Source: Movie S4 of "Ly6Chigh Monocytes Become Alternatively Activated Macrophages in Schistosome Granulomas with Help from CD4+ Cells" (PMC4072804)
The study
The authors infect Cx3cr1-gfp/+ reporter mice with the parasitic worm Schistosoma mansoni, whose eggs lodge in the liver, and use intravital imaging and flow cytometry to study monocytes and macrophages around the eggs.

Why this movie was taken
It is the example of an egg encased in a fully developed granuloma, to be compared with uninfected liver and with eggs lodged exposed in blood vessels. The liver of a live, anaesthetised infected mouse (about 8 weeks post-infection according to the main text) is filmed by confocal microscopy. Green: CX3CR1-GFP+ cells (monocytes and macrophages; some other cell types also express it). Blue: nuclei (Hoechst 33342), as described for the companion movies. Red: auto-fluorescence of the tissue and of the egg. Sinusoidal vessels are the dark areas. White lines: manually drawn tracks of single GFP+ cells; only cells present for more than 5 frames were tracked. Single panel; each frame is a maximum projection of a z stack, one every 30 s, 60 frames, clock 00:00:00 to 00:29:30. Scale bar 50 µm.

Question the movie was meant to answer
How do GFP+ cells in and around a fully developed egg granuloma behave over time, and what are their paths like?

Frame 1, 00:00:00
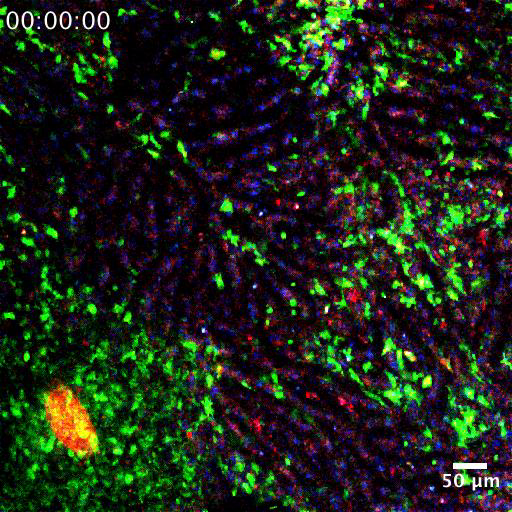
The liver has walled off a schistosome egg, and GFP reports where CX3CR1-expressing cells, mainly monocytes and macrophages, have gathered. Eggs swept up the portal vein jam in small portal vessels, and the living embryo inside secretes antigens. From other work, these drive a CD4 T-cell, type 2 response that surrounds the egg with macrophages, eosinophils, lymphocytes and collagen, shielding hepatocytes from egg toxins at the cost of fibrosis.

Here the autofluorescent egg, roughly 125 µm long, sits inside a broad zone of densely packed, mostly compact GFP+ cells reaching up to about 200 µm from its shell. The cords and sinusoids seen elsewhere cannot be made out in this zone, so the granuloma has probably displaced or replaced the parenchyma. Beyond it, hepatocyte cords still alternate with dark sinusoids. GFP+ cells there are sparser and often elongated, some aligned with the vessels, as expected of monocytes in or along sinusoids. Denser clusters away from the egg may be inflamed portal areas or the edges of lesions outside this volume.

One frame cannot show movement. The test is whether granuloma cells crawl, exchange with the sinusoids or stay put, and whether cells outside travel farther.

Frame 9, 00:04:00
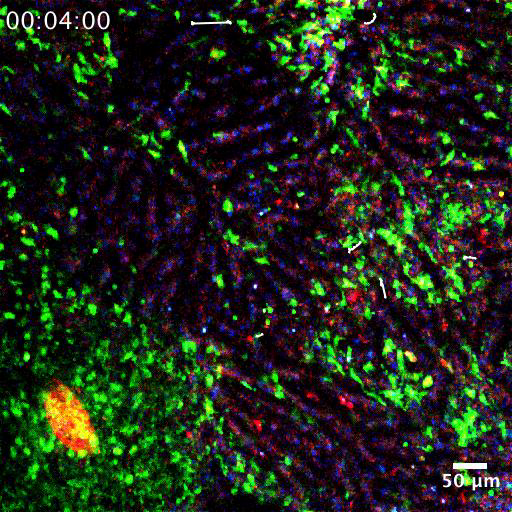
The granuloma is holding its GFP+ cells nearly in place, while a few cells in the surrounding liver travel. Around the egg, recognisable cells keep their positions over four minutes and no track appears. Dense packing, adhesion and collagen probably hold them, although small shape changes could be lost in the projection.

Most GFP+ cells in the outlying parenchyma and clusters also stay put, so mobility belongs to a minority. These cells do not move alike. One next to a dense cluster advances about 25 µm in roughly two minutes, a pace compatible with crawling. Two others cover about 30 µm and nearly 60 µm, mostly in short bursts of 30 s to a minute, then stop. That is fast for crawling, so blood flow may have carried them along a sinusoid before they adhered again; mislinking different cells is another possibility. None of the tracks so far enters the granuloma, but four minutes is too short to exclude slow recruitment.

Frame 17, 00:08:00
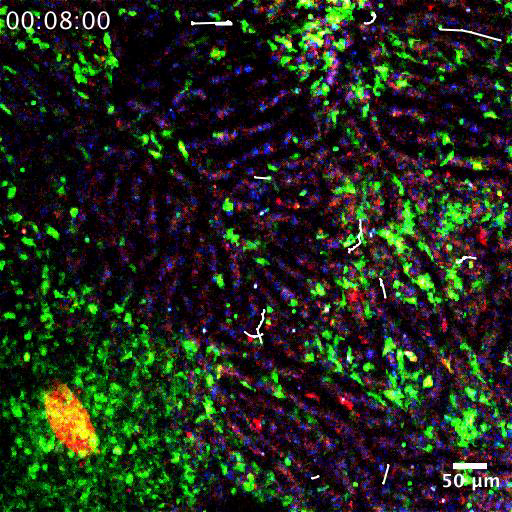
The granuloma still holds its GFP+ cells in place: bright cells around the egg keep their positions for another four minutes and gain no tracks. All the new tracked movement is in the surrounding liver, and it separates more clearly into two modes.

The clearest crawler lies between the granuloma and the inflamed patch. It advances at every step along a gently bent path, covering about 50 µm in four minutes. A cell in the patch turns a corner and adds about 30 µm in three minutes. Both paces, roughly 10–13 µm/min, match monocyte patrolling in other microvessels (9–17 µm/min; PMC5742122), so integrin-dependent crawling along a sinusoid wall is probable.

By contrast, a cell in the parenchyma far from the egg covers about 90 µm in a minute and a half, roughly parallel to the local sinusoids, and another jumps about 30 µm within 30 s and then stays put. Blood flow probably carries these cells between adhesions, although mislinking remains possible.

A second cell beside the main crawler moves about 20 µm toward the granuloma but stops well short of it, so recruitment is still not seen. Most outlying GFP+ cells remain sessile.

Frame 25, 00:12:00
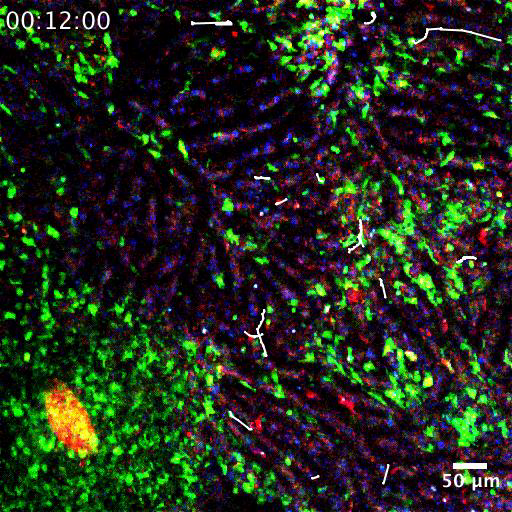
The granuloma still holds its GFP+ cells in place, while a few cells outside keep moving along the sinusoids in steps and pauses. The distant cell that earlier crossed about 90 µm first stalls for about a minute, then advances about 20 µm within 30 s, and bends onto a new course for another 30 µm over two to three minutes. Fast and slow movement are therefore probably states of one cell, not two cell types: flow may carry it until it adheres, then it crawls, perhaps into a branching sinusoid.

One newly tracked cell travels about 40 µm along the vessel direction. It starts slowly, makes most of the distance between 10:00 and 11:00, and slows again, with its path growing toward the granuloma's outer edge. This is the clearest approach so far, but it stops at the margin, so entry is not shown. Nearer the parenchyma's centre, two cells start short tracks of 15–20 µm, and the crawler between the granuloma and the inflamed patch adds about 20 µm before halting outside. Most outlying GFP+ cells remain sessile.

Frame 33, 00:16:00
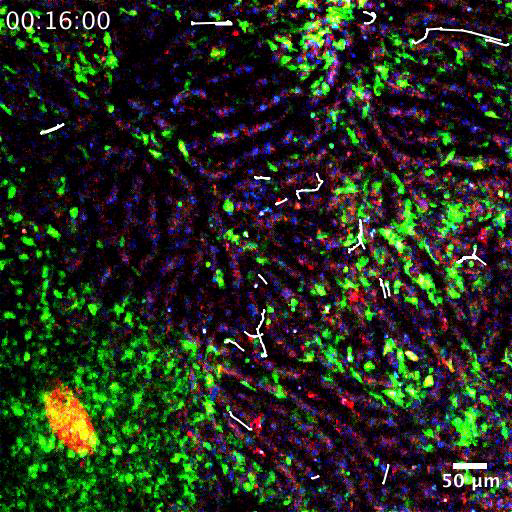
The granuloma still keeps its GFP+ cells in place with no tracks, while cells in the surrounding liver crawl, turn and pause. The cell that began a short path in the mid-parenchyma is the clearest crawler: it rounds a bend, advances at almost every step and turns again, adding about 50 µm in three and a half minutes. That steady pace, near 15 µm/min, and the curvature fit adhesive crawling through connected sinusoids rather than carriage by flow.

Another cell, in parenchyma far from the egg, shuttles within one channel: it runs out, comes back past its starting point and runs out again, along a single line about 35 µm long, all in about two and a half minutes. Patrolling monocytes elsewhere also move with or against flow (PMC5742122), but the longest leg is covered within about 30 s, which is fast for crawling. Unsteady flow in a narrow or blocked sinusoid could also swing it back and forth.

New tracks also run beside two older ones, suggesting that successive cells use the same or adjacent channels. The earlier candidate approach gained nothing. A second one appears: just outside the granuloma a cell crawls about 30 µm in three minutes with its path bending toward the margin, but it does not cross, so recruitment remains unseen.

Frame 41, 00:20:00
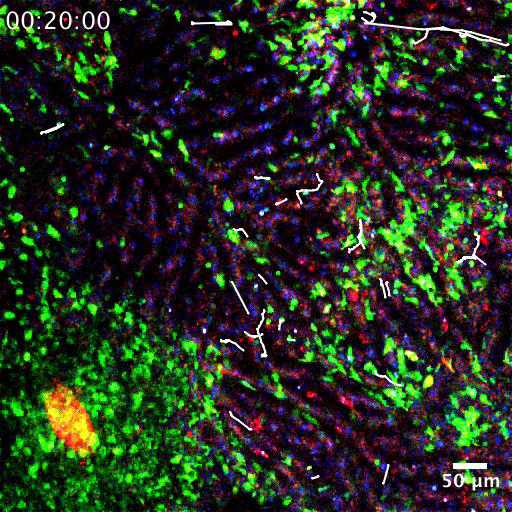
The granuloma still holds its GFP+ cells in place, gaining no tracks over twenty minutes, while the surrounding liver shows both modes of movement again. In the extreme case, a new path follows the distant cell's earlier route and now extends about 200 µm to a dense cluster. It grows in bursts: about 30 µm between 16:00 and 17:00, then a pause, then roughly 150 µm in 90 s, with about 90 µm of that in one 30 s step. No monocyte crawls that fast, so blood flow probably carried the last part. Two cells may be joined here, because a slower GFP+ cell remains where the pause occurred while a fast one passes. A path of about 50 µm that appears within a minute outside the granuloma may also reflect carriage.

A cell inside an inflamed cluster instead lengthens its path over several frames to roughly 45–50 µm, as an adhesive crawler would. Clustered GFP+ cells are therefore not all fixed. The earlier mid-parenchyma crawler adds only a few micrometres and stops, while another cell nearby rounds a bend over about 25 µm and also halts, so crawling includes pauses.

One path near the granuloma lengthens slightly toward its margin, but no cell is tracked entering.

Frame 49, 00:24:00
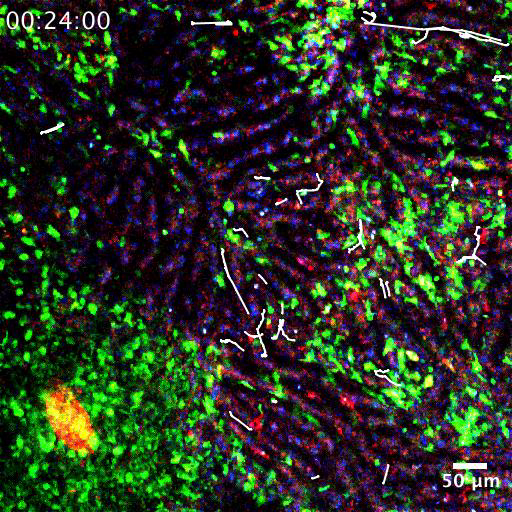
The granuloma still holds its GFP+ cells in place without tracks, while cells in the surrounding liver mostly crawl, turn and double back. The cell whose path of about 50 µm appeared abruptly outside the granuloma now adds nearly as much again, but in successive steps along a gentle curve over about two and a half minutes, then stops. I suggested flow for that path; this part, near 20 µm/min, looks more like fast crawling along a sinusoid wall, and it leads past the granuloma, not in.

In the inflamed cluster, the crawler makes a U-turn and runs back about 20 µm, which passive carriage would not readily produce. Between that cluster and the granuloma, short paths meet in a knot: a cell moves in along one branch, and the next leg leaves sharply turned, about 25 µm roughly toward the granuloma, before stopping well short. One cell may have turned, or different cells may share connected sinusoids.

Beside the route of the long run, a cell makes only small local loops, and no comparable run recurs. Local movement without tracked entry remains the pattern.

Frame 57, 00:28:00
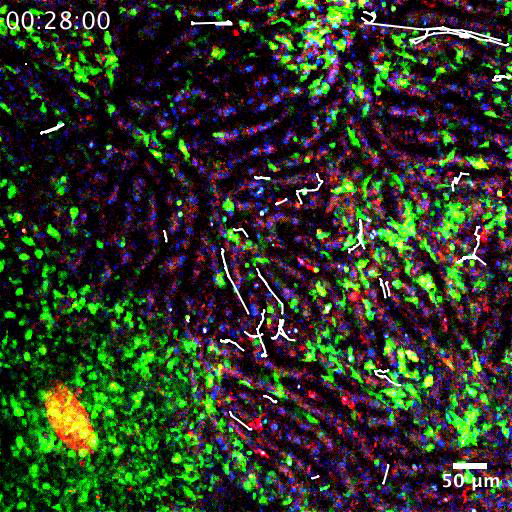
The granuloma still has its GFP+ cells in place around the egg near the end of the half-hour, while cells in the surrounding sinusoids keep moving. One leaves a knot of short paths outside the granuloma and advances about 65 µm in three and a half minutes, about 10 µm per step, joining and extending a route that another cell had already marked. A GFP+ cell leads the path at each stage. It runs nearly parallel to the 100 µm path beside it and stays equally far from the egg, so both cells probably crawled along neighbouring sinusoids past the lesion rather than approaching it.

Far from the egg, a new path leaves the place where a cell had been looping beside the long route. It covers roughly 75 µm in about 90 s and ends at almost the same spot where the first distant cell had stopped. That cell probably lingered for minutes and then detached, so flow may have carried it to a shared sticking point. A cell in the inflamed patch turns and adds about 25 µm. Near the granuloma, one cell moves 15–20 µm toward its margin and halts outside.

Entry is never seen. Perhaps few open sinusoids lead into the mature lesion, but recruitment slower than this movie, or by cells present too briefly to be tracked, remains possible.

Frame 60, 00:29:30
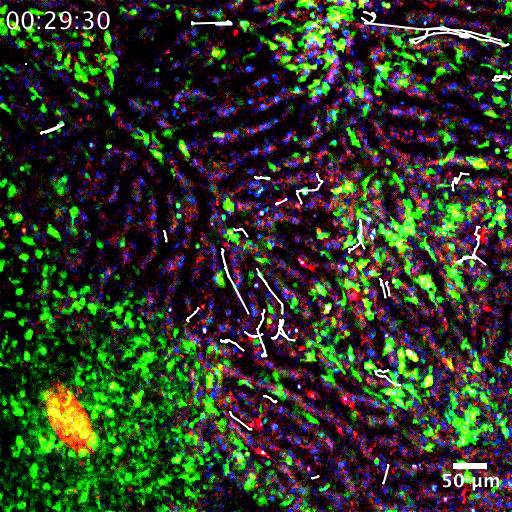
The granuloma reaches the end of the movie with its GFP+ cells still in place around the egg, and the one clear mover heads away from it. A cell that had been resting just outside the granuloma's edge sets off into the parenchyma. It covers about 15–20 µm in its first 30 s, then slows over the next minute to total roughly 25 µm. Such a start and slowdown could be a cell loosening its adhesion, crawling or rolling along a sinusoid and gripping again. Its outward course gives no sign of attraction to the egg, though a single path cannot rule out a chemokine gradient. It began outside, so this is not exit from the granuloma.

Elsewhere, tracked cells barely advance. Over the half-hour, the bright cells of the mature granuloma behave as a stable population beside a liver where a minority of cells move. Dimmer cells between them cannot be followed one by one, so small rearrangements inside the lesion are not excluded.

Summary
The liver has enclosed a schistosome egg in a granuloma, packed with CX3CR1-GFP+ cells up to about 200 µm from the shell. These are probably mostly monocytes and macrophages, and from other work type 2 immunity builds such lesions and shields hepatocytes from egg toxins (PMC3625856). From 00:00:00 to 00:29:30 the recognisable granuloma cells stayed nearly in place, probably held by packing, adhesion and matrix. Most GFP+ cells in the surrounding liver were also sessile, but a minority moved along or near sinusoids. Some crawled at about 10–20 µm/min, turned and paused, such as the mid-parenchyma cell at 00:12:30–00:16:00. Others moved in bursts: about 90 µm in 90 s by 00:08:00, and about 150 µm in 90 s by 00:19:00 at the end of a 200 µm path, probably carried by flow unless cells were mislinked. One cell shuttled along a single line by 00:16:00, one in an inflamed cluster had doubled back by 00:24:00, and by 00:28:00 another had passed outside the granuloma. Two cells crawled up to or toward the granuloma's margin and stopped (00:12:00, 00:16:00); the last clear mover, at 00:29:30, headed away. No tracked cell entered it.

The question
The movie answers this partly. Bright GFP+ cells within the mature granuloma show little displacement and carry no tracks; comparing 00:00:00, 00:16:00 and 00:29:30 shows this best. Outside, most cells are also sessile, while a few follow short, bent or retraced paths (00:16:00, 00:24:00) or longer, straighter ones (00:20:00, 00:24:00). Paths near the lesion pass it, stop outside or lead away. In the study's companion movies, cells are tracked through the sinusoids of uninfected liver, and in the exposed-egg movie some tracks pass within tens of micrometres of the egg. The contrast therefore fits the mature granuloma, rather than the egg itself, keeping moving cells at a distance. These are single movies with different magnifications and durations, so the difference is not a measured rate. Cells present for five frames or fewer were not tracked, and projection hides depth, dim cells and small movements, so brief visits or slow recruitment remain possible.

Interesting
First, the middle of the granuloma beyond the egg shows only about half the Hoechst and tissue autofluorescence of the parenchyma. Loss of hepatocytes and poor perfusion could explain this, and also the lack of tracked entry. I am fairly sure of the contrast but unsure of its cause, since depth or bright GFP could mask nuclei. Intravenous dextran, then nuclear staining of sections, would test it.

Second, dense GFP+ clusters away from the egg are mostly sessile too, yet contain an occasional crawler (00:20:00–00:24:00). Retention may therefore accompany inflammation generally, or these may be edges of other lesions. I am fairly sure of the behaviour, not its cause; deeper stacks and collagen imaging would help.

Third, three successive paths use nearly one route far from the egg, and two of them, sixteen minutes apart, end at almost the same spot (00:12:00, 00:28:00). Certain sinusoids, and certain points in them, may be preferred for flow or adhesion. I am fairly sure the routes coincide but not that the cells are all different. Faster imaging with labelled plasma, with and without integrin blockade, would separate these.

